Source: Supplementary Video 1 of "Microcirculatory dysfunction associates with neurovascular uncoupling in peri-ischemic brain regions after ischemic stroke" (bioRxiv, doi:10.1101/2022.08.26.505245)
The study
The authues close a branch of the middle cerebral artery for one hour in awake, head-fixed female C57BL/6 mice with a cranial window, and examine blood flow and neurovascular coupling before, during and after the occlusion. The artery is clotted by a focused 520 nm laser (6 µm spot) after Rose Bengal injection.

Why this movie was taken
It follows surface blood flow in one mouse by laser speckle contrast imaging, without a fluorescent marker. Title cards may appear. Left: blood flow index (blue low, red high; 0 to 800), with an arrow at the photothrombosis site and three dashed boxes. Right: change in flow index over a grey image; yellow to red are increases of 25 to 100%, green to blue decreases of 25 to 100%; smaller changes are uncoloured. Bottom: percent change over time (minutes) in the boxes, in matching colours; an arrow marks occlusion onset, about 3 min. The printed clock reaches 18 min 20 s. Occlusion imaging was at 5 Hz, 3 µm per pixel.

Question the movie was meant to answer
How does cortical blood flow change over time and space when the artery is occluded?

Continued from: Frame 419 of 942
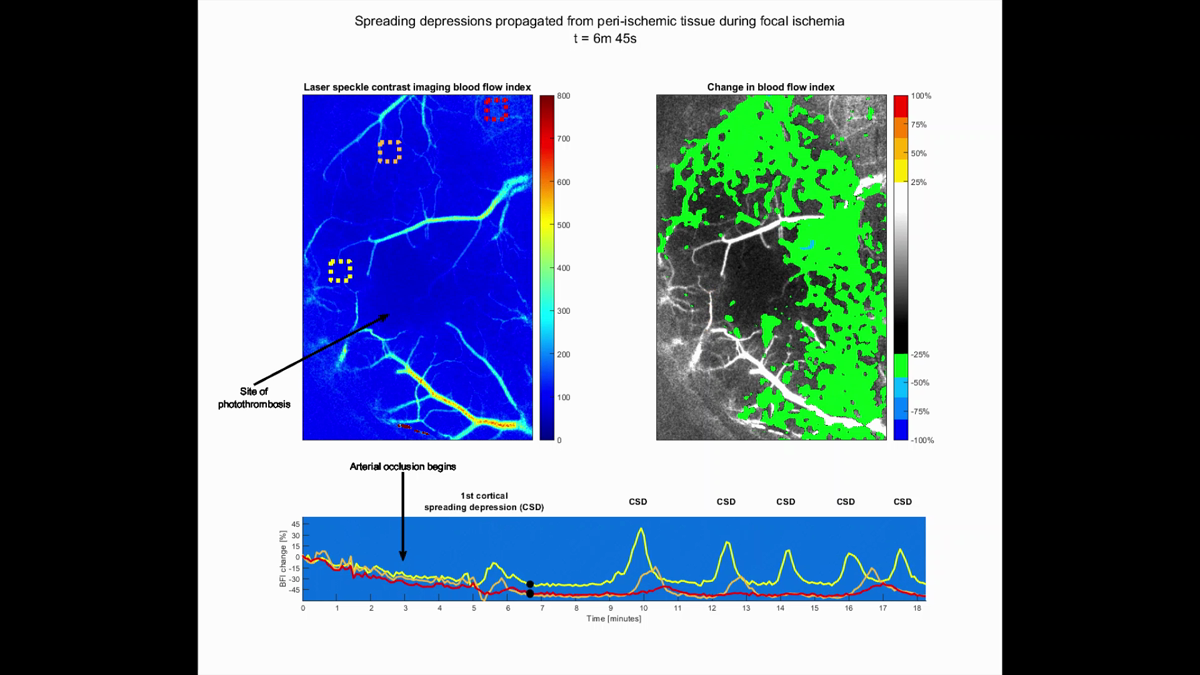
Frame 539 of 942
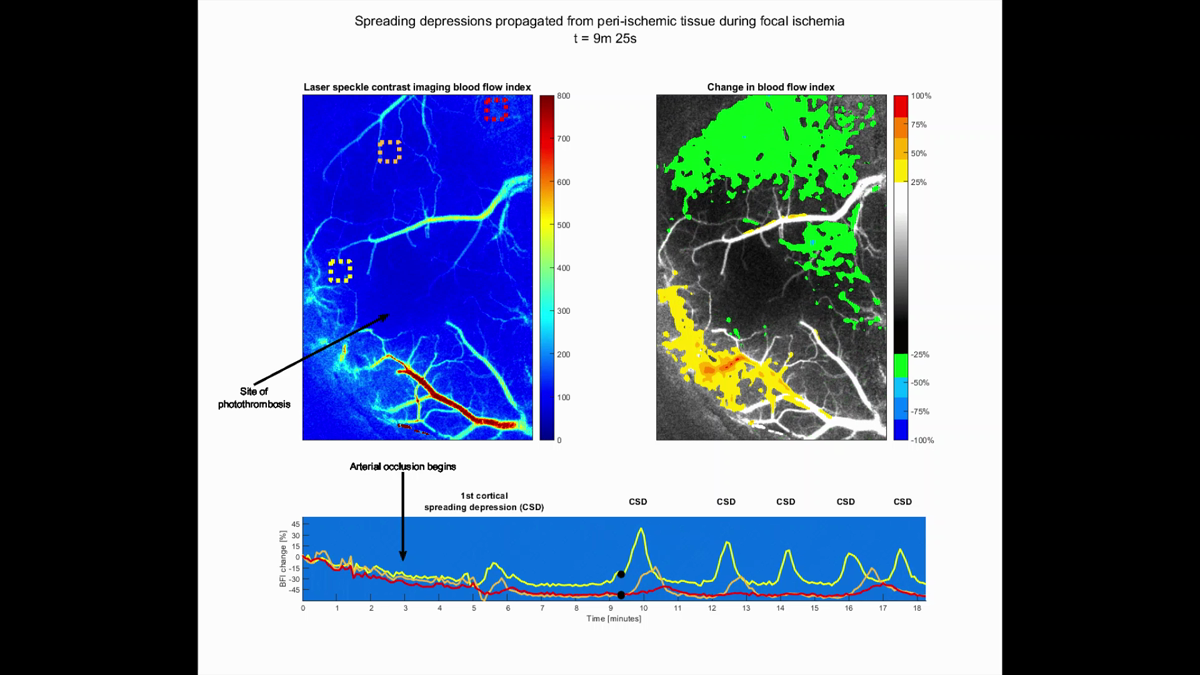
The cortex has probably begun a second spreading depolarization, seen again only through its vascular response. Between about 9 min 10 s and 9 min 25 s, the better-supplied vascular tree beyond the clot gains more than 25% flow, and over 50% around its main vessel's inner end. The gain extends along the core's flank toward the yellow box, which has risen to about -23%. The orange and red boxes stay near -50%, so this local dilation is unlikely to reflect a general pressure rise. It repeats the first wave's territory, perhaps because arterioles there retain enough inflow to dilate.

Earlier, from 7 min 20 s to 7 min 40 s, blood passes the laser site again but takes only the side twig; the main branch toward the trunk stays empty. Clot at the site has therefore probably loosened while clot still blocks the branch downstream. A slender vessel leading from that edge of the core to the trunk's root brightens at the same moment, probably draining the refilled twig. The small patch where the twig ends gains flow, but the rest of the core does not, and the route fails by 7 min 50 s.

The undersupply is only partly lasting: it clears from tissue near the lower vessel roots before the new gain, while persisting beyond the trunk.

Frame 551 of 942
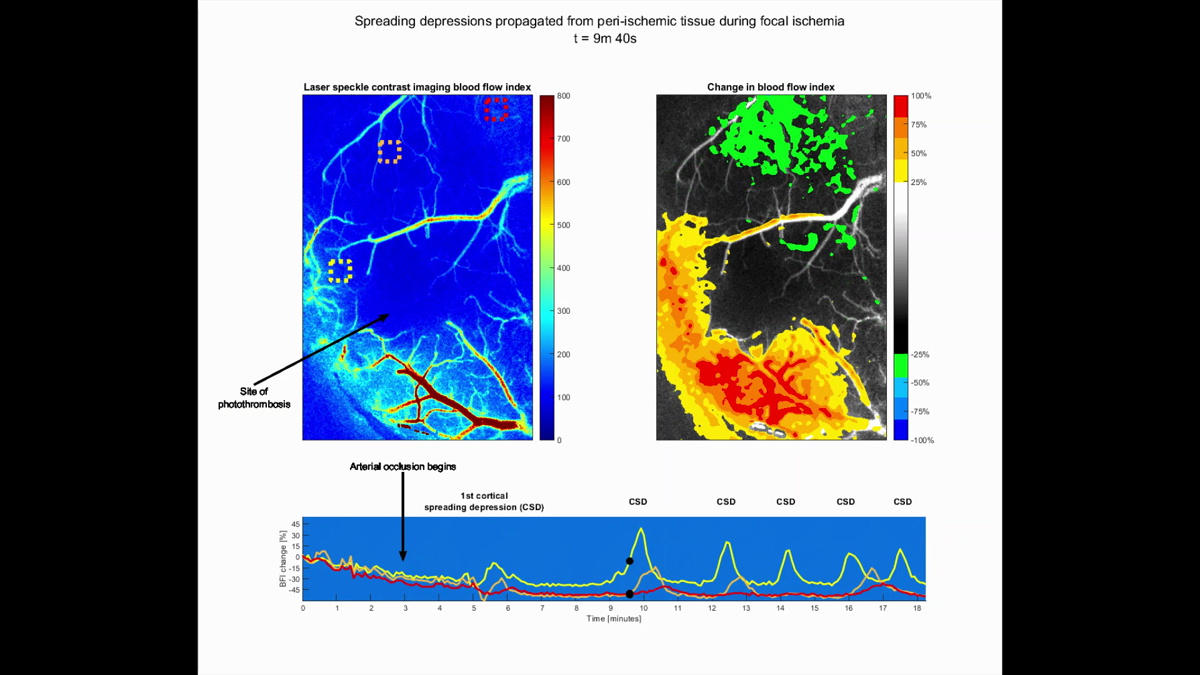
The second spreading disturbance now drives a strong hyperemia around the ischemic core. Tissue around the vascular tree beyond the clot gains more than 75% flow relative to the occluded state by 9 min 40 s, strongest along branching vessels, so its arterioles are probably dilating, perhaps through potassium, nitric oxide and prostanoids. The gain also advances along the core's flank, passing the yellow box by 9 min 35 s and reaching the tip of the large trunk. That box climbs to about -5%, nearly its pre-occlusion flow.

The core stays dark with a sharp edge, so the response travels around it; its cells may already be depolarized, or its vessels may lack inflow to show a response. The trunk now carries about a fifth more than when the waves began, which fits extra drainage if it is a vein. Deficits beyond the trunk shrink without a new constriction, unlike the first wave. The orange and red boxes were still near -50% just before, so this is probably dilation beginning ahead of the main front.

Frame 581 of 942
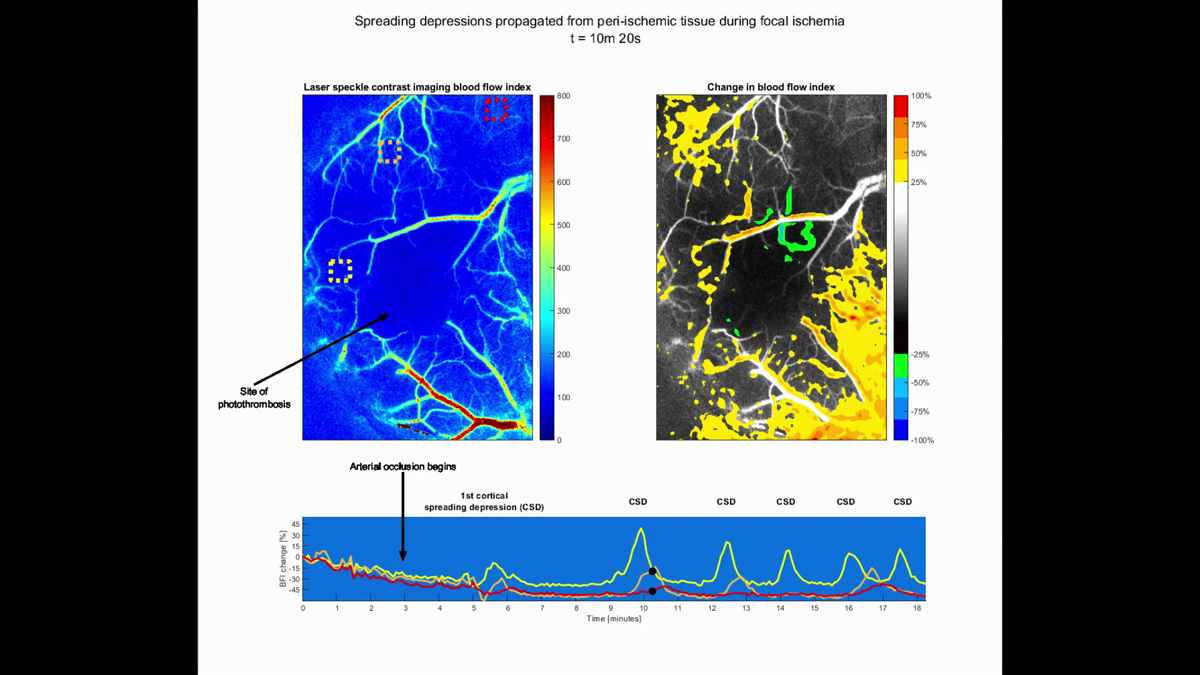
The second spreading disturbance sweeps around the ischemic core, and vessels dilate then lose that dilation in sequence, as a travelling depolarization would cause. The hyperemia peaks between 9 min 55 s and 10 min, with most of the vascular tree beyond the clot and the core's yellow-box flank up more than 75%. Flow fades first in that tree, while the gain moves past the trunk tip to the orange box and also up the core's opposite flank. The yellow box peaks near +38% and is already back to about -20%, just as the orange box rises from -50% to a similar level. This delay argues against a shared pressure surge.

The orange-box tissue constricted during the first wave but now dilates, so its response was not fixed by location. Better inflow beforehand is not the reason, since it started this wave near -50%, lower than before the first; its arterioles' responsiveness may have changed. The red box has risen only slightly. The trunk's flow swells by about 60% and subsides with the tissue, as a draining vein would. One fine artery twig crossing the trunk goes the other way: it loses its flow by 10 min, perhaps through clot or constriction, and a collateral inlet to the core's edge may go with it. The core gains only about 15%.

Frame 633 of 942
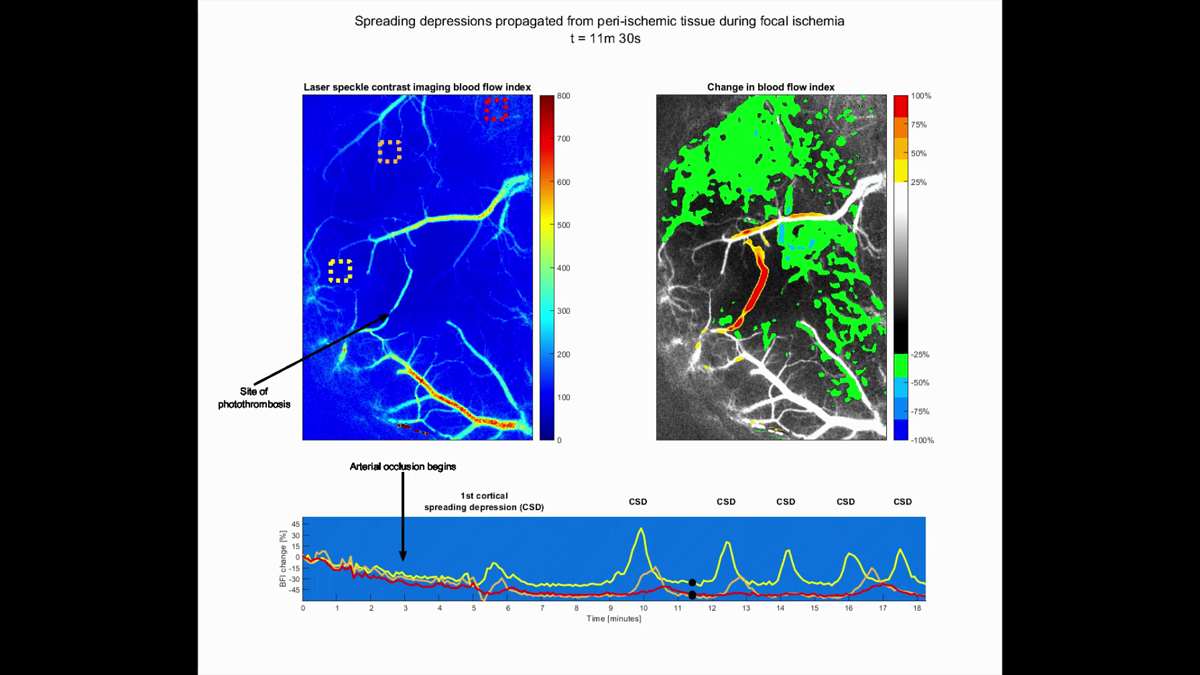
The cortex leaves its second hyperemia and returns to oligemia, with arterioles probably reconstricting in the wave's wake. The last gain fades beside the trunk's root on the core's opposite flank at 10 min 40 s, where the response arrived late. Small vessels then lose flow first, and by 11 min 30 s the deficit fills the orange-box tissue and that opposite flank, while the yellow-box flank is spared at about -35%. The red box rises weakly to about -40% after the orange box before returning to -50%; this order supports a travelling wave.

The main branch of the target artery reopens by 10 min 55 s and is still open at 11 min 30 s, carrying over 75% more flow than in the occluded state, though well under half its first level. The core tissue around it changes little, so penetrating arterioles or capillaries may remain constricted or blocked. The trunk meanwhile keeps about 20% more flow than at the start of the waves, which suggests that blood entering the artery crosses to it through some tissue, perhaps beyond the core. Reopening a surface artery is evidently not yet tissue reperfusion.

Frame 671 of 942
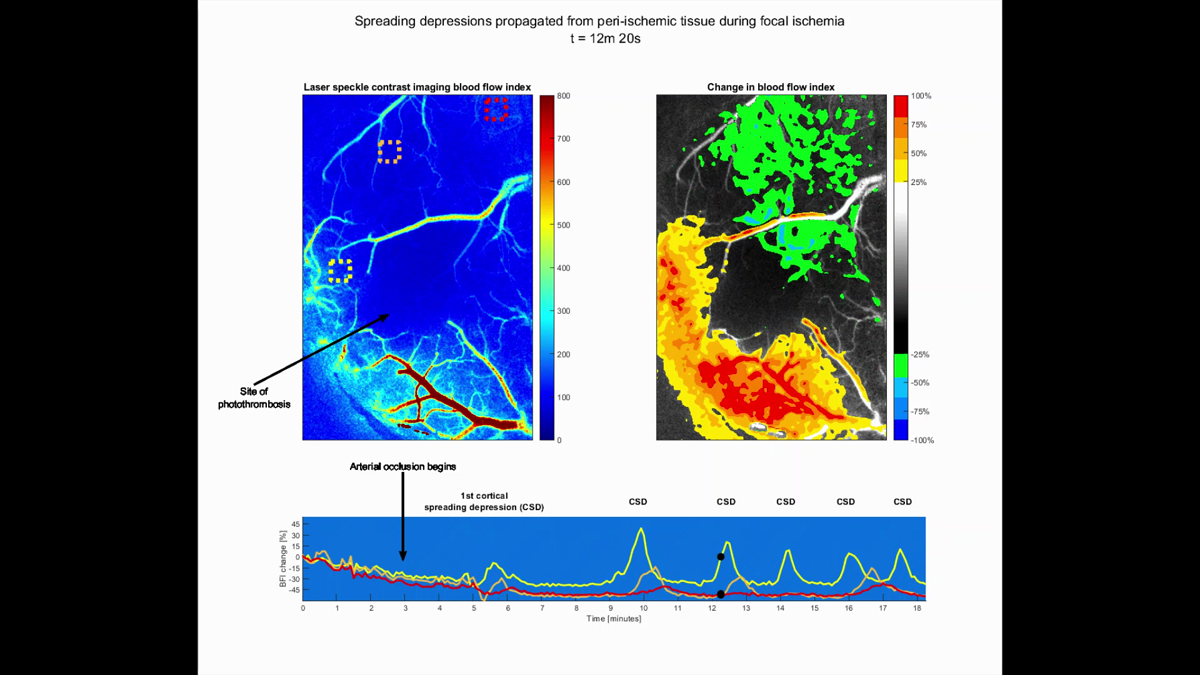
The cortex launches a third spreading disturbance, again read through its vascular response. By 11 min 55 s a branch of the better-supplied tree beyond the clot gains over 25%. The gain then fills the surrounding tissue and runs along the core's flank by 12 min 10 s, and by 12 min 20 s exceeds 75% in much of the tree and reaches the trunk tip. This vessel-first start suggests dilation of a feeding arteriole, possibly conducted along its wall, or earlier drainage if that branch is a vein. The yellow box climbs from about -35% to 0%, while the orange and red boxes remain near -50%, although deficits already shrink beside the advancing front.

The target artery closes again by 11 min 45 s, just before the new response. Losing that inflow may have tipped rim cells into depolarization, but the timing alone cannot prove it. The trunk loses about a fifth of its flow within seconds of the closure, back to near its level at the start of the waves, which supports its draining the artery's territory. It then rises again with the hyperemia. The thin line of gain left along one edge comes from a slow sideways drift of the trunk. The core remains starved, with only a slight rise.

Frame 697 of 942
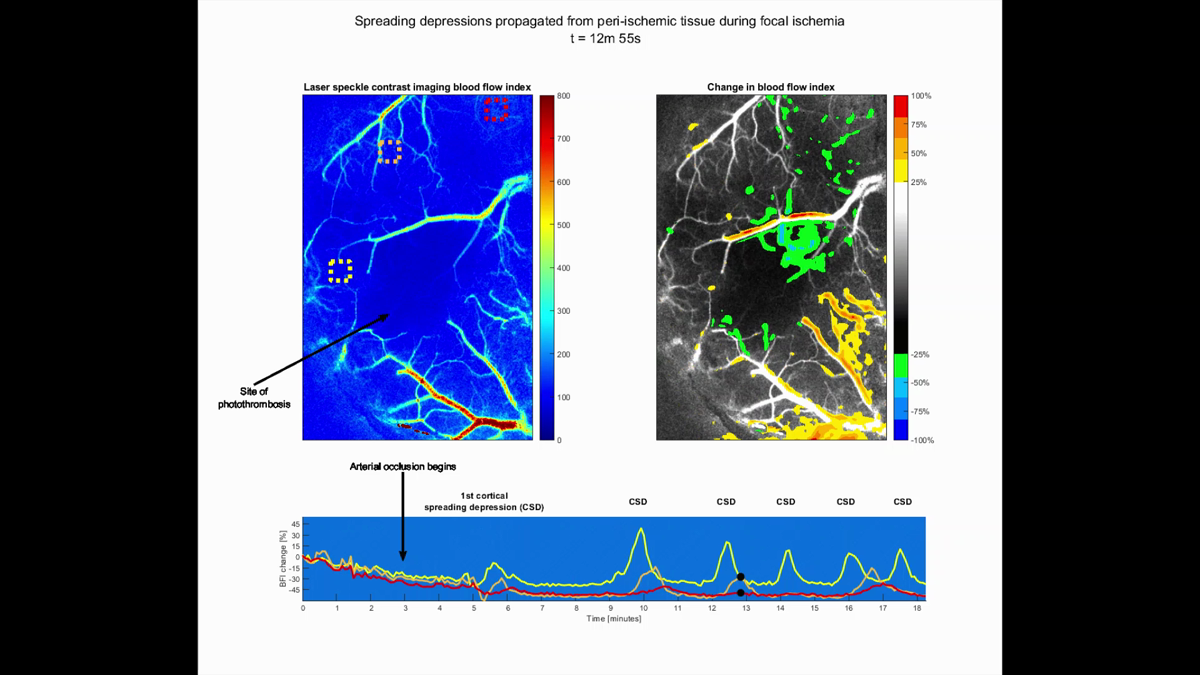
The third spreading disturbance passes around the ischemic core, and arterioles probably dilate and then quickly reconstrict behind it. Hyperemia is greatest near 12 min 35 s, with much of the better-supplied tree up more than 75%, then collapses within about 20 s, leaving gains mainly near its roots and up the core's opposite flank. The yellow box peaks near +20%, a rise about three quarters the size of the second wave's, and drops to about -28% as the orange box climbs to match it. That delay again supports travel, while the red box stays near -50%, so the response seems to weaken with distance.

Orange-box tissue mostly just loses its deficit, because the map compares it with its flow before oligemia.

Small vessels at the core's edge now fall below their occluded-state flow, suggesting local reconstriction. The deficit beside the trunk persists where fine artery twigs lost their flow during the second wave, so those inlets have not recovered. The core remains starved.

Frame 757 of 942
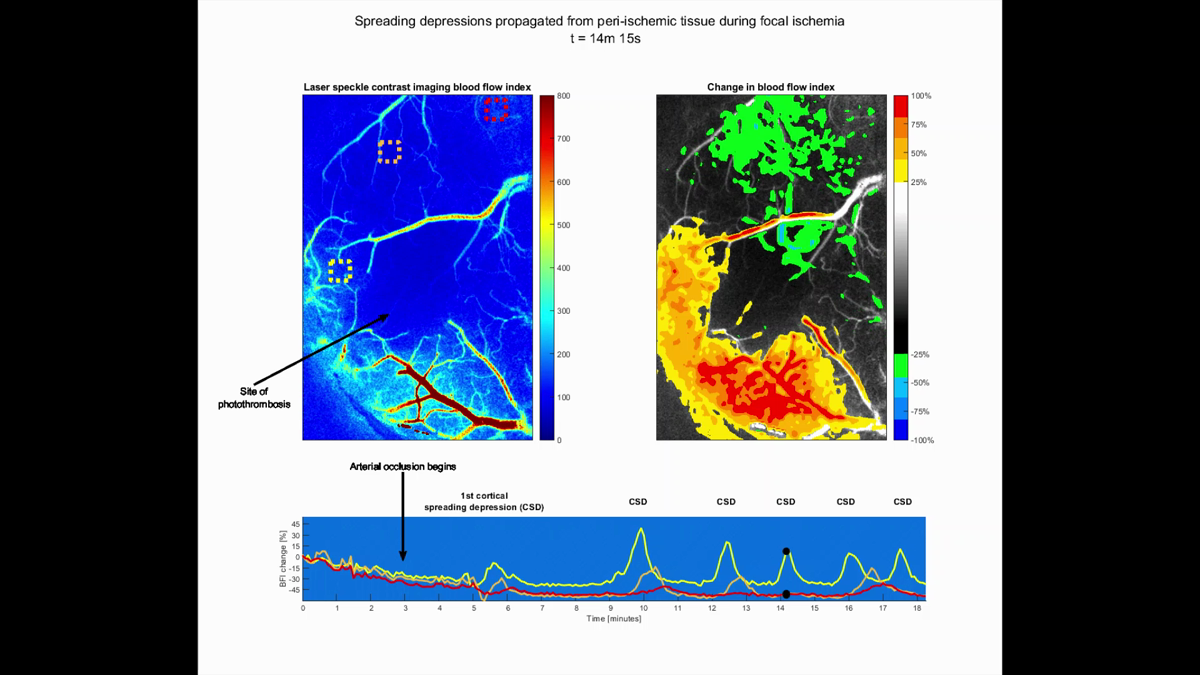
The cortex first finishes its third disturbance, then launches a fourth while oligemia still surrounds much of the core. The last hyperemia fades from the core's opposite flank by 13 min 10 s. Flow then falls along small vessels before the tissue between them, covering the orange-box region and part of that flank by 13 min 35 s, probably through arteriolar reconstriction.

At 13 min 50 s one branch of the better-supplied tree starts to dilate. By 14 min 15 s much of that tree gains over 75%, and the response has run along the yellow-box flank to the trunk tip. The yellow box peaks near +8%, below the previous two peaks and only about 1 min 45 s after the last, so its vessels may have had too little time to recover. The orange and red boxes remain near -50%.

No reopening and closure of the whole target artery is seen before this wave, which weakens my suggestion that losing its inflow is the trigger. A short segment near the laser site gains slightly, but the core remains starved.

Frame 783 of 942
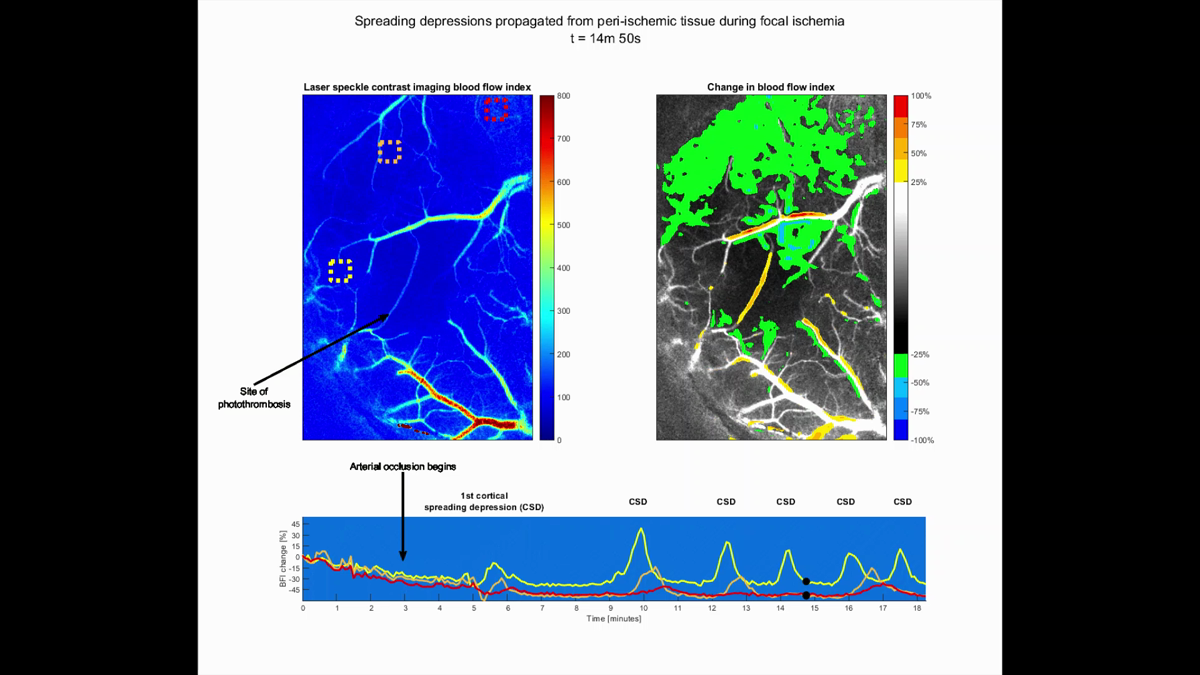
The fourth disturbance's vascular response dies out at the trunk tip on the yellow-box side and reaches the core's opposite flank only weakly. Its hyperemia still exceeds 75% across much of the better-supplied tree at 14 min 20 s, but the yellow-box flank loses its gain by 14 min 35 s, and the tree clears last, from the core's edge back toward its roots, by 14 min 45 s. That order reverses the second wave's, so arterioles farthest from good inflow probably reconstrict soonest. On the opposite flank the oligemia mostly lifts for a time and a few vessels gain, but no broad hyperemia follows.

The yellow box returns to about -33%, while the orange and red boxes stay near -50% and oligemia widens over the orange-box tissue. Depolarization may have stopped at the trunk tip, perhaps because the cells were still refractory, or it may have passed through vessels unable to dilate; flow cannot distinguish these.

The target artery reopens by 14 min 50 s, over 50% above its occluded flow. Reconstriction in the tree may have raised pressure across the unstable clot. Core tissue still does not gain, and small deficits appear at its edge, so reopening again fails to reperfuse it.

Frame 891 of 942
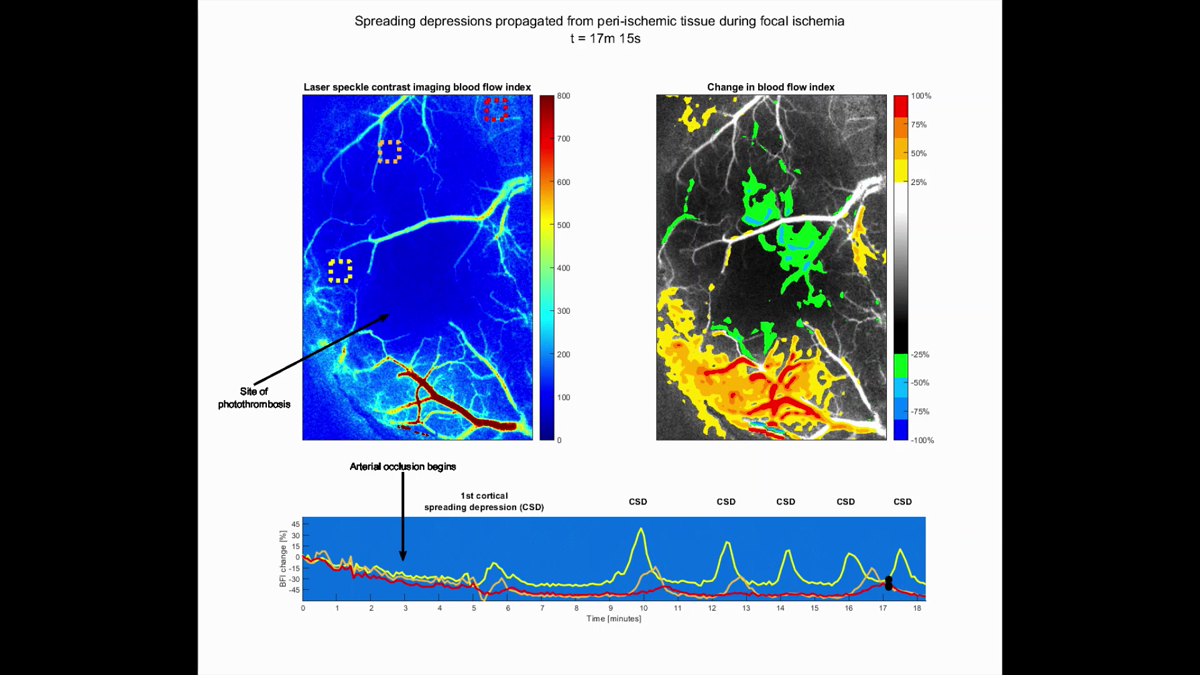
The cortex sends a fifth disturbance around the core and launches a sixth before it has finished. The target artery carries over 75% more than its occluded flow by 15 min 5 s, through the laser site and on into a fine twig that crosses the trunk, with a small gain in tissue there. It weakens from 15 min 20 s and has almost failed as dilation begins nearby at 15 min 35 s; the trunk again loses about a fifth of its flow with it. The core gains nothing.

Unlike earlier waves, the fifth travels one way. It raises only part of the better-supplied tree's tissue, mostly by less than 50%, and the opposite flank not at all, perhaps because cells there were still refractory. A compact patch of hyperemia travels along the yellow-box flank to the trunk tip and beyond. The yellow box peaks first, near +5%, then the orange (about -17%) and red (about -35%), supporting propagation. Because orange-box tissue responds strongly again after missing the fourth response, that wave probably did stop short.

Oligemia meanwhile spreads over the opposite flank, clearing by 17 min 15 s as a small gain appears by the trunk's root. Whether the fifth wave or the sixth cleared it is uncertain: the sixth already raises much of the tree over 50%.

